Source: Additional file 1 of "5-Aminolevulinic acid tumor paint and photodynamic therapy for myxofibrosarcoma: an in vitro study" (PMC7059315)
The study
The authors give 5-aminolevulinic acid (5-ALA), a precursor that cells convert in mitochondria to the fluorescent photosensitizer protoporphyrin IX, to cultured human myxofibrosarcoma cells (MUG-Myx1) and to benign human adipose-derived stromal cells. They test it as a fluorescent tumor label and as a light-activated treatment.

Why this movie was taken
It is the live-imaging test of photodynamic therapy on the tumor cells; a companion movie shows the stromal cells under similar conditions. Live MUG-Myx1 cells, exposed to 5-ALA for 3 h (500 µg/mL), are filmed in one panel on a laser scanning confocal microscope (×10 objective). Grey is bright field; red is emission at about 603–738 nm under the 405-nm laser, which also supplies the treatment light. Images were taken every second for 20 min and are played at a stated 50× speed; the file has 229 frames, so the exact interval per frame is unsure. No clock or scale bar. Red arrows in the last frame are added annotations.

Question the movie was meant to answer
Do the shape, structure or red signal of the 5-ALA-treated tumor cells change during 405-nm exposure, and if so, how, where and when?

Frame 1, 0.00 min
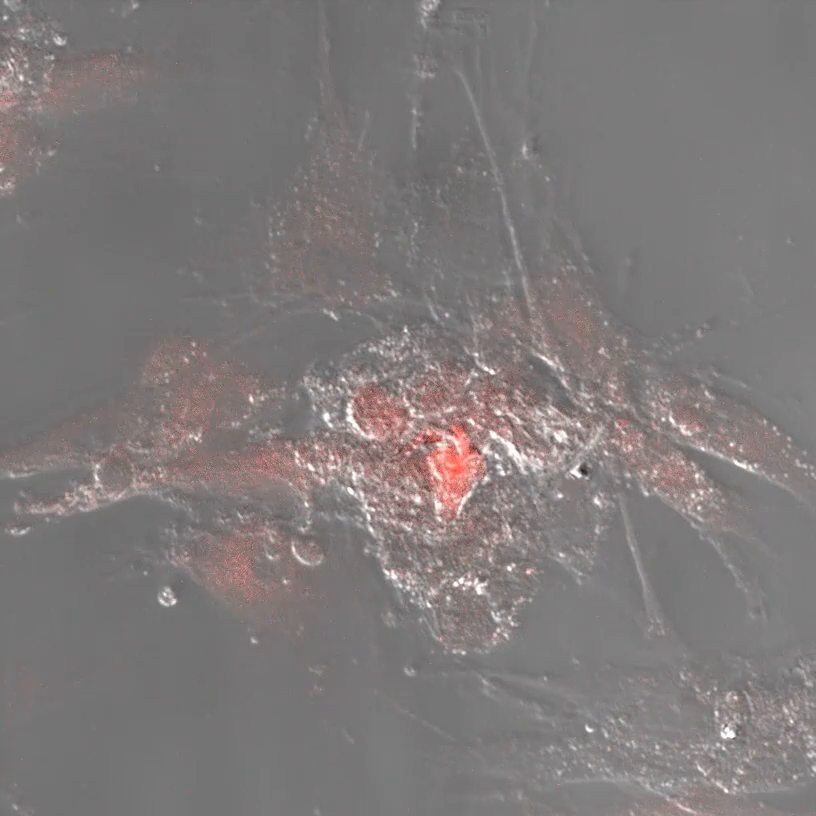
These MUG-Myx1 myxofibrosarcoma cells have been turning 5-ALA into protoporphyrin IX (PpIX) for about 3 h, and they now carry their own photosensitizer. In the haem pathway, 5-ALA bypasses the regulated first step. PpIX forms in mitochondria and builds up when ferrochelatase cannot insert iron fast enough, a bottleneck often seen in tumours. The 405-nm laser excites PpIX near its absorption peak. Some of that energy returns as the fluorescence recorded here, and some passes to oxygen, producing singlet oxygen that damages membranes and proteins close to where it forms. The same light therefore reports the drug and tests whether it injures the cells.

At the start the cells still look mostly attached: spindle-shaped and spread bodies overlap in a cluster and keep long, thin processes. PpIX-range signal is diffuse through their cytoplasm but uneven between cells, and strongest in one compact, folded body at the cluster's centre. That body may be a cell with high PpIX or a thicker, already damaged one; autofluorescence could contribute. The central cell mass is coarsely granular, and a few smooth, rounded bodies, possibly blebs or vacuoles, are already present, so not every such structure seen later can be blamed on the light.

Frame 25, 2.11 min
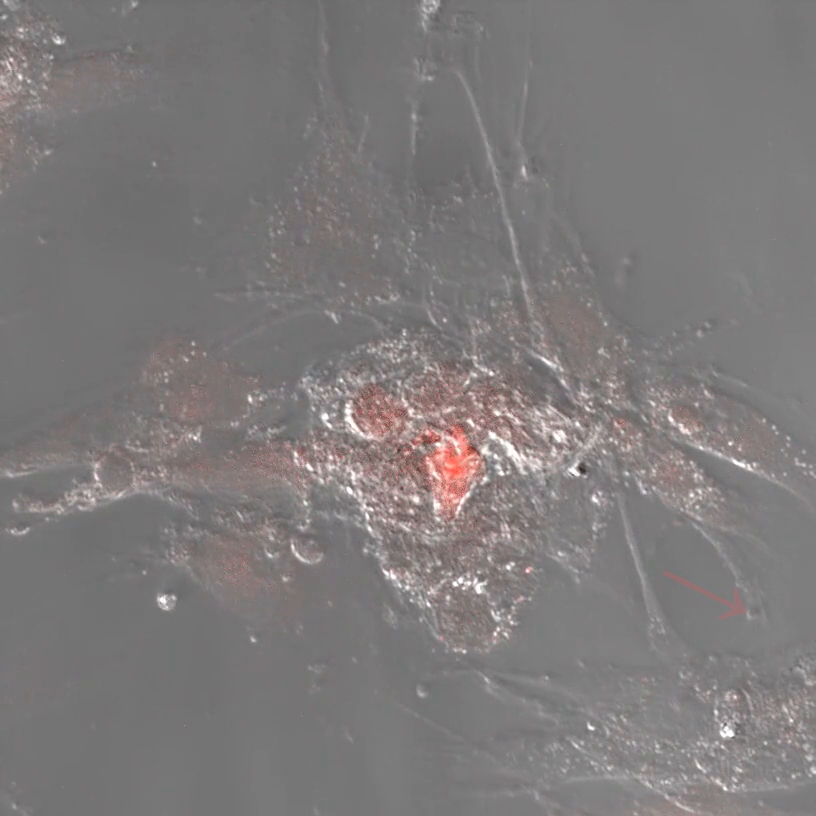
The MUG-Myx1 cells are bleaching their PpIX and, at the same time, one of them has begun to contract. The spread cells left of, above and below-left of the central mass have lost roughly 40–50% of their signal. The likely cause is photobleaching: in other work, singlet oxygen made by excited PpIX also destroys the porphyrin, so the fading suggests photochemistry is under way but does not by itself show injury.

From about 1.4 min, the flattened cell above the mass abruptly starts to draw its upper margin in toward the cluster. Granules and a bright bead near the edge slide together in one direction while the central mass stays put, so this is real movement rather than a focus change. A clear gap starts to open between the two long processes above it. Its left margin also pulls in slightly. Actomyosin contraction or failing adhesion could drive this; one movie cannot tell light-triggered contraction from chance motility.

The central folded body and its rounded neighbour have lost only about a tenth and a seventh of their signal, although display saturation hides some loss in the folded body. They may hold more PpIX, have less oxygen, or contain stable autofluorescent material.

The newly added arrow marks a thin process whose tip carried a tiny bead from the start. The bead has become slightly larger and sharper, so it may be an early bleb.

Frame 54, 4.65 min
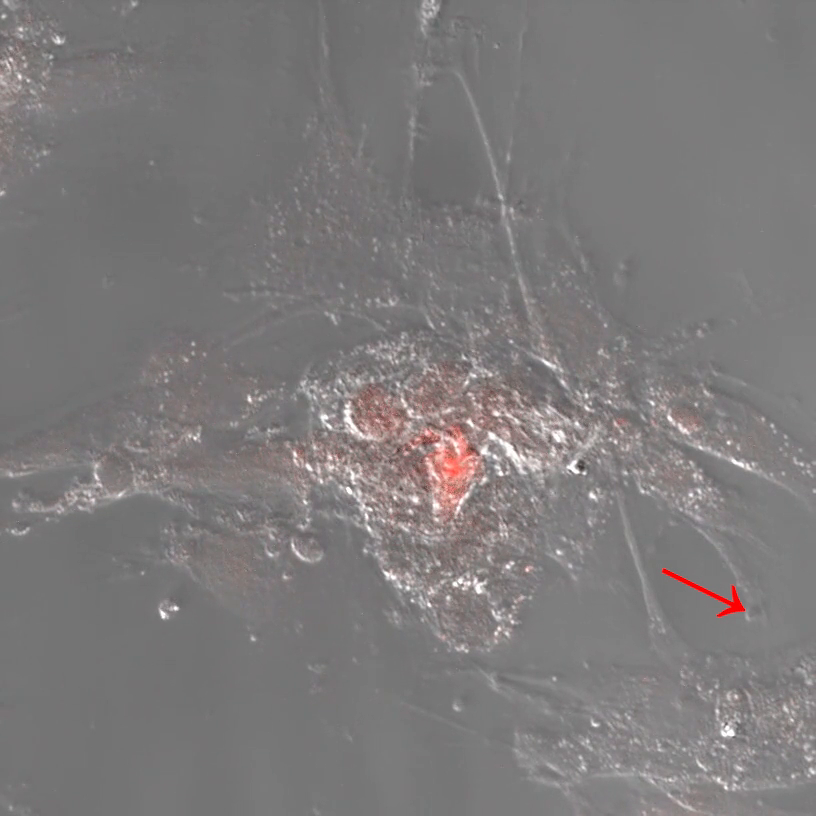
The MUG-Myx1 cells are now retracting at several edges while their PpIX continues to bleach, and this is the largest mechanical change so far. The flattened cell above the cluster has pulled its upper margin well back, leaving a smooth, cell-free gap between the two long processes; a bead on its right-hand edge has slid down to meet the longer process. From about 2.5–3 min the separate cell at the lower right also gathers in its thin left margin, which becomes a thick, sharp border. Both movements start suddenly and are already slowing, as expected when a stretched sheet loses adhesions or its actomyosin tightens. In endothelial cells, photodynamic treatment with another photosensitizer raised myosin light-chain phosphorylation within 5 min through ROCK (PMC7563359), so contraction on this timescale is plausible here, but no cytoskeletal marker tests it.

PpIX signal in the spread cells, including those on the right, is down to about 30% of its starting value. The gradual decline with cell bodies in place fits photobleaching better than leakage through ruptured membranes. The central folded body keeps about 84%, its rounded neighbour about 75% and the oval body in a right-hand cell about two thirds, which could reflect thickness, PpIX content or a more stable fluorophore.

The bead at the marked process tip is now a small ring, clearly wider than at the start, which supports an early bleb.

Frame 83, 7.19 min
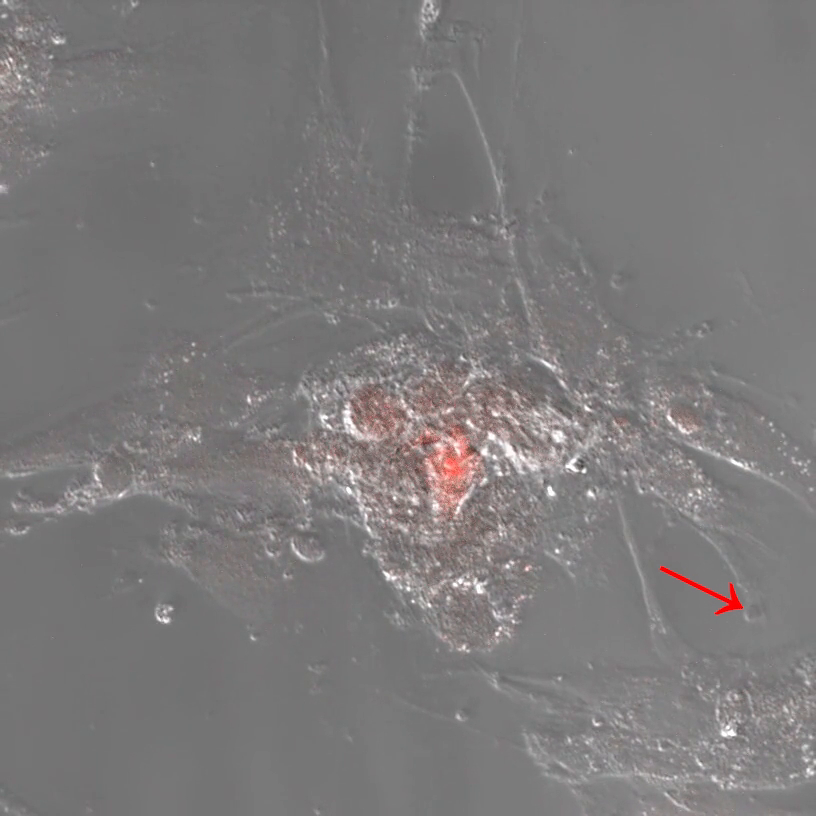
The retraction of the MUG-Myx1 sheet margins is slowing toward a new resting position. The flattened cell's upper margin, now beaded with crowded granules, moves only a little further, and the lower-right cell's thickened left margin creeps inward at a falling rate. This decaying movement fits tension relaxing after adhesions give way or after a burst of contraction. A small image jump at about 4.8 min, probably a pause in acquisition, adds a step but does not explain the steady movement on either side of it.

At the marked process tip, the bead is now a distinct ring, more than half as wide again as at the start. Blebs form where membrane detaches from the actin cortex and cytoplasmic pressure pushes it out. In blebs that cycle normally, expansion lasts about 10–30 s and retraction 1–2 min (PMC4632591); this one has grown for minutes, which suggests a cortex that is not being rebuilt. Photo-oxidative damage is a plausible cause.

PpIX loss in the spread cells slows because only about a fifth of their signal remains. The central folded body keeps about three quarters, its rounded neighbour about two thirds and the right-hand oval body a little less. No whole cell has rounded up or burst.

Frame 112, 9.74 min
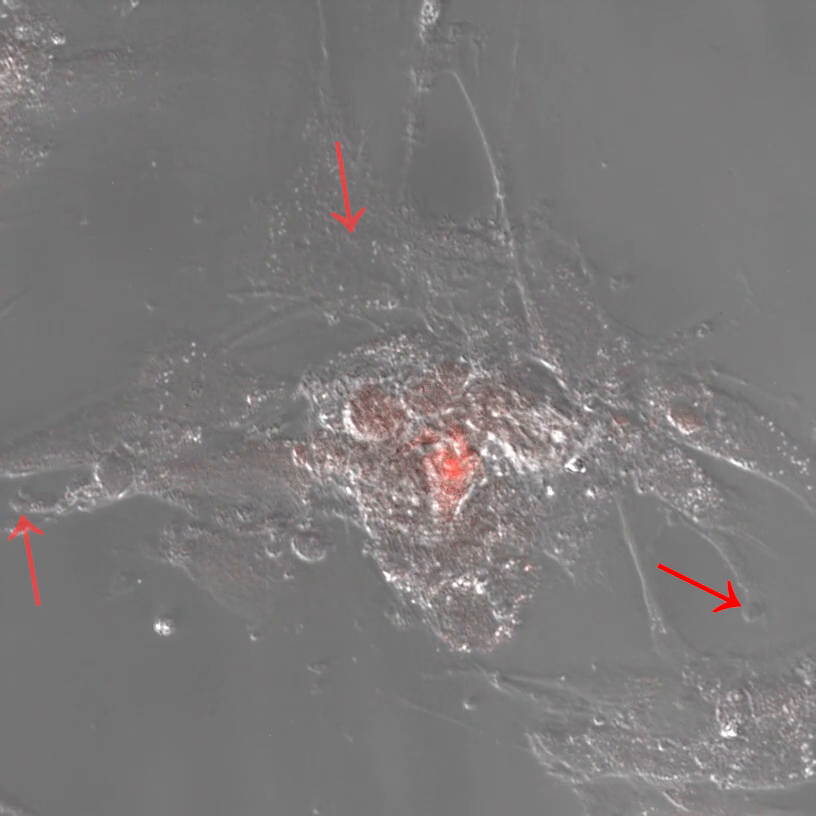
The MUG-Myx1 sheets have nearly finished retracting, but the bleb at the marked process tip keeps swelling. Its rim has become thinner and paler as the ring widens to nearly twice its starting width, as expected when a membrane bulge fills with organelle-poor fluid. The flattened cell's upper margin and the lower-right cell's margin now creep only slightly, so the cluster as a whole looks quiet.

Two added arrows mark the flattened cell above the cluster and a process at the far left. The flattened cell shows only faint lines at its marked upper surface, with no clear bleb; a short oblique line also stands off its unmarked left margin. The compact bright corner at the far-left process end has become a slightly broader, softer edge, which may be an early bulge.

Residual PpIX fluorescence falls a little further everywhere. The spread cells keep about 10–20% of their starting signal, whereas the central folded body keeps about 73% and its rounded neighbour about 60%. Any further singlet oxygen production from PpIX is probably concentrated there. No cell has burst or detached.

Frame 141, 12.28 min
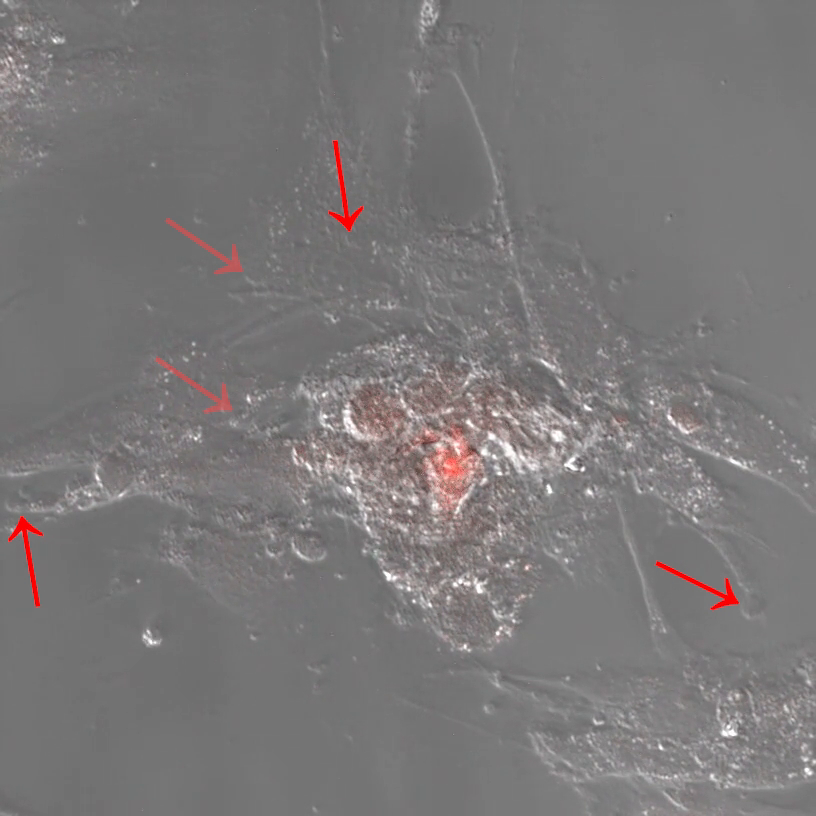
Blebbing in the MUG-Myx1 cells is spreading from one site to several. The ring at the right-hand process tip has reached about twice its starting width, which establishes sustained growth. At the far-left process, the membrane end now pushes outward as a smooth arc in front of the granules, leaving a clear space behind it, the usual look of membrane lifted off an organelle-holding cortex. At the newly annotated left margin of the flattened cell, a short oblique line has lengthened and begun to curve outward, probably the start of another bleb. A faint curved line also appears on its upper surface.

The second newly annotated site, in the thin cytoplasm beside the central mass, shows slightly rearranged granules but no certain bleb.

The cell-free gap between the two upper processes keeps a smooth, concave lower border. A flattened sheet under tension tends to form such an arc between its remaining adhesions, and the sheet edge is still creeping inward very slowly.

PpIX-range fluorescence changes little: the central folded body and its rounded neighbour keep most of what they had, while the spread cells stay nearly dark. The growing blebs therefore belong to cell parts that have already bleached. No cell ruptures or rounds up.

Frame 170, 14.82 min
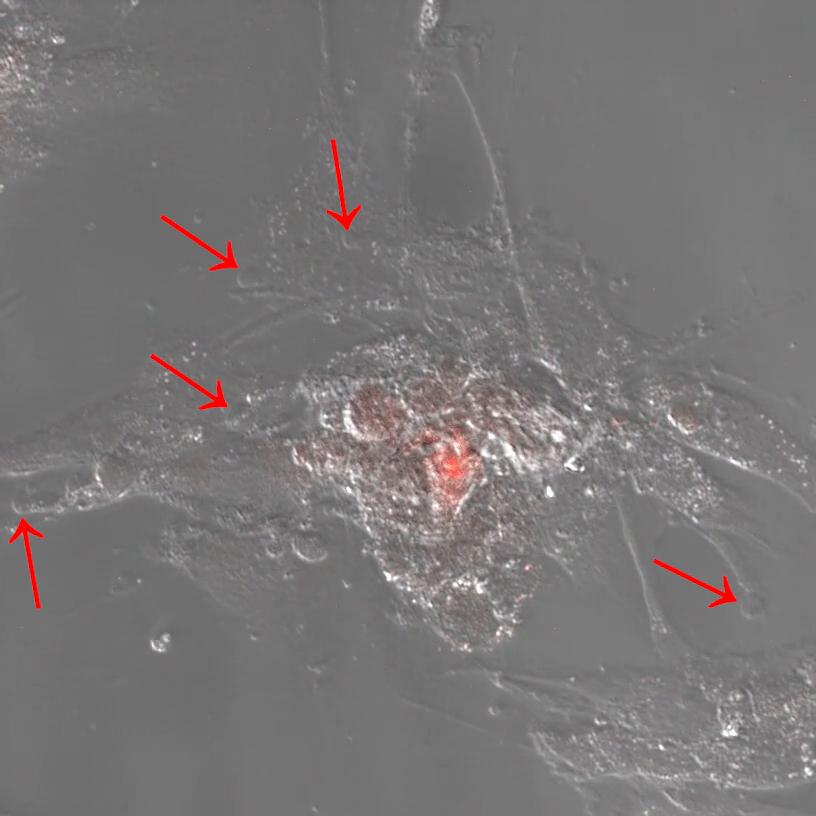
The flattened MUG-Myx1 cell above the cluster is now blebbing at its left margin. The oblique line seen earlier has curved into a smooth arc and moves steadily outward beyond the cell edge, its fastest advance so far. Its clear interior fits membrane lifting off the actin cortex and filling with organelle-poor cytoplasm. Steady movement in one direction is hard to explain by focus change or ruffling. A second, smaller arc on the cell's upper surface also enlarges.

The far-left process behaves differently. Its smooth end keeps pushing outward until about 13.4 min, then pulls back abruptly within one frame, roughly 5 s, and continues to draw in more slowly, while granules behind it stay in place. The rim stays intact and becomes sharper. This partial pull-back could be recoil after a local attachment failed or after pressure was released; visible rupture is not seen. The bleb at the right-hand process tip persists with little further growth. A faint rounded outline is emerging in the thin cytoplasm left of the central mass, too weak to call.

PpIX-range signal is nearly unchanged, brightest in the central folded body and weaker in its rounded neighbour. These blebs therefore arise after most of the bleaching, as delayed injury could, but timing alone does not prove that light caused them. No cell has detached or rounded up.

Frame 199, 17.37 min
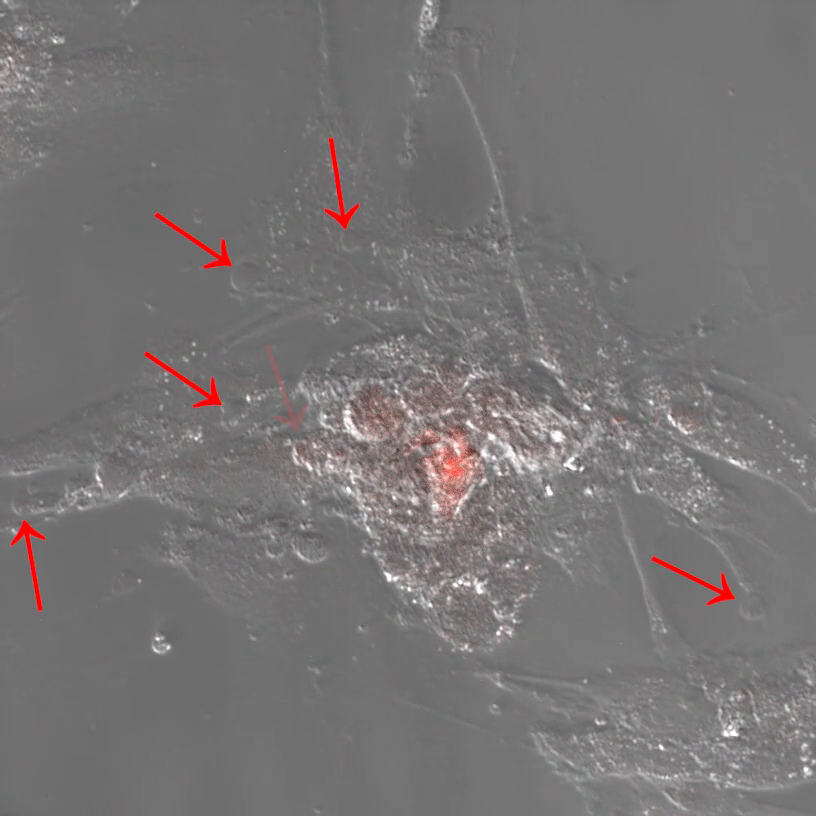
The flattened MUG-Myx1 cell keeps inflating the bleb at its left margin, which has become a wide, smooth, rounded bulge nearly half as wide again as at 14.8 min. Its growth without pause or retraction fits membrane lifting off the actin cortex as fluid fills it, with no cortex rebuilt beneath to pull it back. Photo-oxidative damage to membrane–cortex links is a plausible cause.

The arc on the same cell's upper surface enlarges only slightly. The ring at the right-hand process tip persists with slow growth, and the far-left process end, which recoiled earlier, keeps a smooth rim slightly further in. The outline in the thin cytoplasm beside the central mass is a little rounder. At the newly annotated left margin of the central mass there is at most a faint dark patch, with no distinct bleb.

The smooth area between the two upper processes remains cell-free ground left by the retracted sheet; its border barely moves now.

PpIX-range signal remains essentially stable, and no cell has visibly ruptured or detached.

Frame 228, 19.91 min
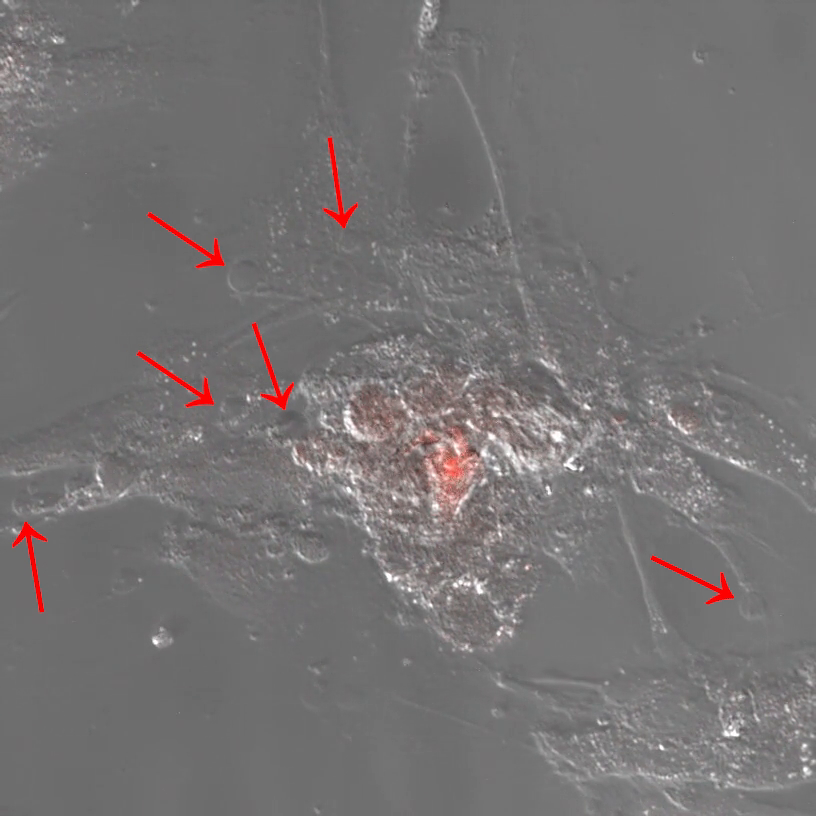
The MUG-Myx1 cells keep blebbing at a few thin margins. The bleb at the flattened cell's left margin has become a nearly complete, smooth circle, though its outward advance is slower than before. At the left margin of the central mass, where there was at most a faint dark patch, a smooth, dark, rounded bulge emerges gradually, probably another bleb. The outline in the thin cytoplasm nearby also looks rounder, and the ring at the right-hand process tip grows only slightly. The arc on the flattened cell's upper surface loses contrast, so it may be flattening or leaving focus, and the far-left end barely changes.

In other cells, blebs that cycle normally expand for about 10–30 s and retract over 1–2 min as a contractile cortex reforms (PMC4632591). The left-margin bleb has grown for about 8 min and the process-tip bleb for nearly the whole movie without recovering, which suggests failed cortex repair, perhaps with water entering through damaged membranes or impaired ion pumping.

PpIX signal stays stable. The sequence is therefore bleaching and sheet retraction together in the first minutes, then slow, local blebbing. That fits phototoxic injury, but without unlit or 5-ALA-free cells here, the cause is not proven. No cell visibly ruptures or detaches, so death is not shown.

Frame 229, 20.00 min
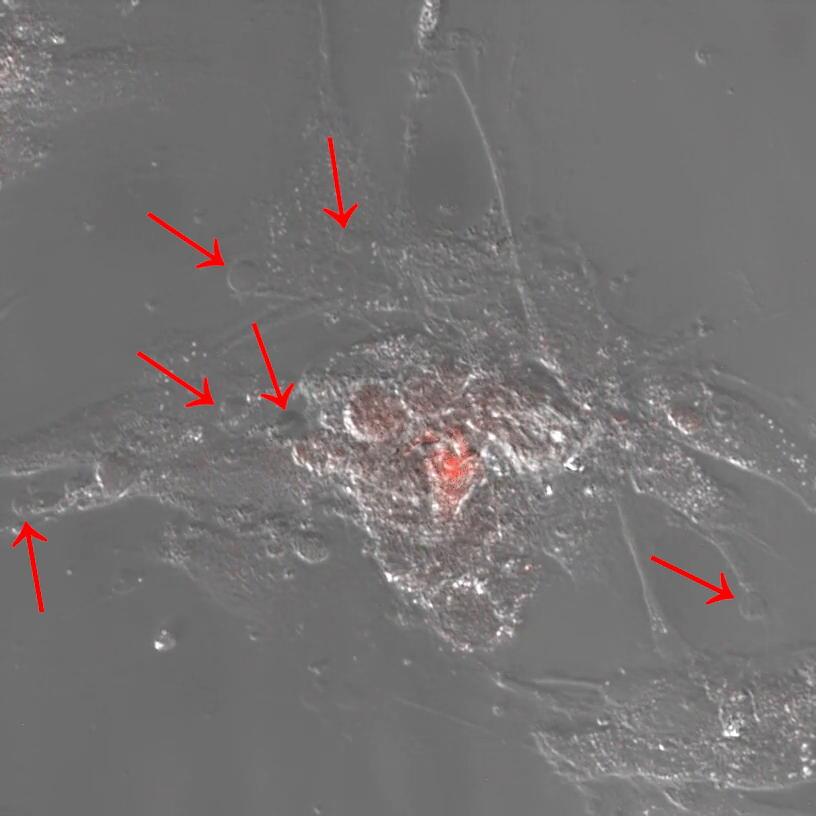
The MUG-Myx1 cells do not visibly change over these last few seconds. The blebs at the flattened cell's left margin, the left edge of the central mass and the right-hand process tip keep their size and outline, neither retracting nor bursting. An interval this short is too brief to show whether they have stopped growing, but it fits swelling that develops over minutes, probably through slow fluid entry and failed cortex repair, rather than sudden rupture. PpIX-range signal in the central folded body and its rounded neighbour differs only within frame-to-frame flicker.

The movie therefore ends with most PpIX signal lost early from the spread cells, the margins of at least two flattened cells drawn in, blebs present at a few thin margins, and the cluster still attached with its long processes. That is consistent with sublethal or still-developing photodynamic injury. Whether these cells later recover or die cannot be judged from this movie.

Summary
MUG-Myx1 cells fed 5-ALA accumulate PpIX, made in mitochondria. The 405-nm light makes it fluoresce and, as known from other work, produce singlet oxygen that destroys both the dye and nearby membrane and protein. Spread cells lose about 40–50% of their signal by 2 min, about 70% by 4.7 min and about 80% by 7 min, as expected from photobleaching. The compact central body dims by about a third over the movie (a minimum, because display saturation hides early loss) and its rounded neighbour by about half. Mechanical change begins early. From about 1.4 min the flattened cell above the cluster retracts its upper margin, and from about 2.5–3 min the lower-right cell draws in its left margin; both slow by 7 min and then only creep. A bead already present at the right-hand process tip swells into a ring about twice as wide by 12 min. From about 12 min the flattened cell's left margin grows a smooth bleb to the end. The far-left process end bulges, then recoils abruptly at about 13.5 min. A last probable bleb emerges beside the central mass after 17 min. No cell visibly bursts or detaches.

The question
Yes, shape, structure and signal all change, though the cause is not settled. Spread cells fade mostly between 0 and 4.65 min, while the central body largely persists. Sheet margins retract mostly between 1.4 and 7 min (compare 0.00, 4.65 and 7.19 min); granules move with the edge while the central mass stays still, so focus drift does not explain it. Blebs then grow locally: the process tip throughout (0.00, 7.19 and 12.28 min) and the flattened cell's left margin (12.28, 17.37 and 20.00 min) are convincing. The far-left bulge and the one beside the central mass are probable; the upper-surface arc and the thin-cytoplasm outline remain weak. Long processes and most cell bodies stay in place. Light-activated PpIX is a likely cause but not proven: the companion stromal cells also received 5-ALA and light, lost their signal, and at least one appears to retract late, so they are not an untreated control. Death is not shown.

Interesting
First, retraction starts while the spread cells still hold half or more of their signal, whereas the left-margin bleb grows after bleaching. Contraction and blebbing may be separate responses to one early dose. Photodynamic treatment of endothelial cells with another photosensitizer activates ROCK and myosin within 5 min (PMC7563359). I am confident of the order, less of the mechanism. A ROCK inhibitor, labelled actin and an unlit field would test it.

Second, the persistent central signal may be autofluorescence, PpIX in an oxygen-poor cell mass, a dead cell, or fluorescent PpIX photoproducts, which emit at deeper red wavelengths (PMC12688037) and could fall within this broad band. I cannot choose among these. Emission spectra, cells without 5-ALA, and a viability dye would separate them.

Third, two blebs grow for minutes without retracting, unlike cycling blebs that retract within 1–2 min (PMC4632591), yet the far-left bulge recoils within seconds. This suggests failed cortex repair at some sites and sudden release at another; confidence is high for the motions and low for the causes. Labelled membrane and actin, a calcium indicator, osmotic changes and post-light imaging would test it.

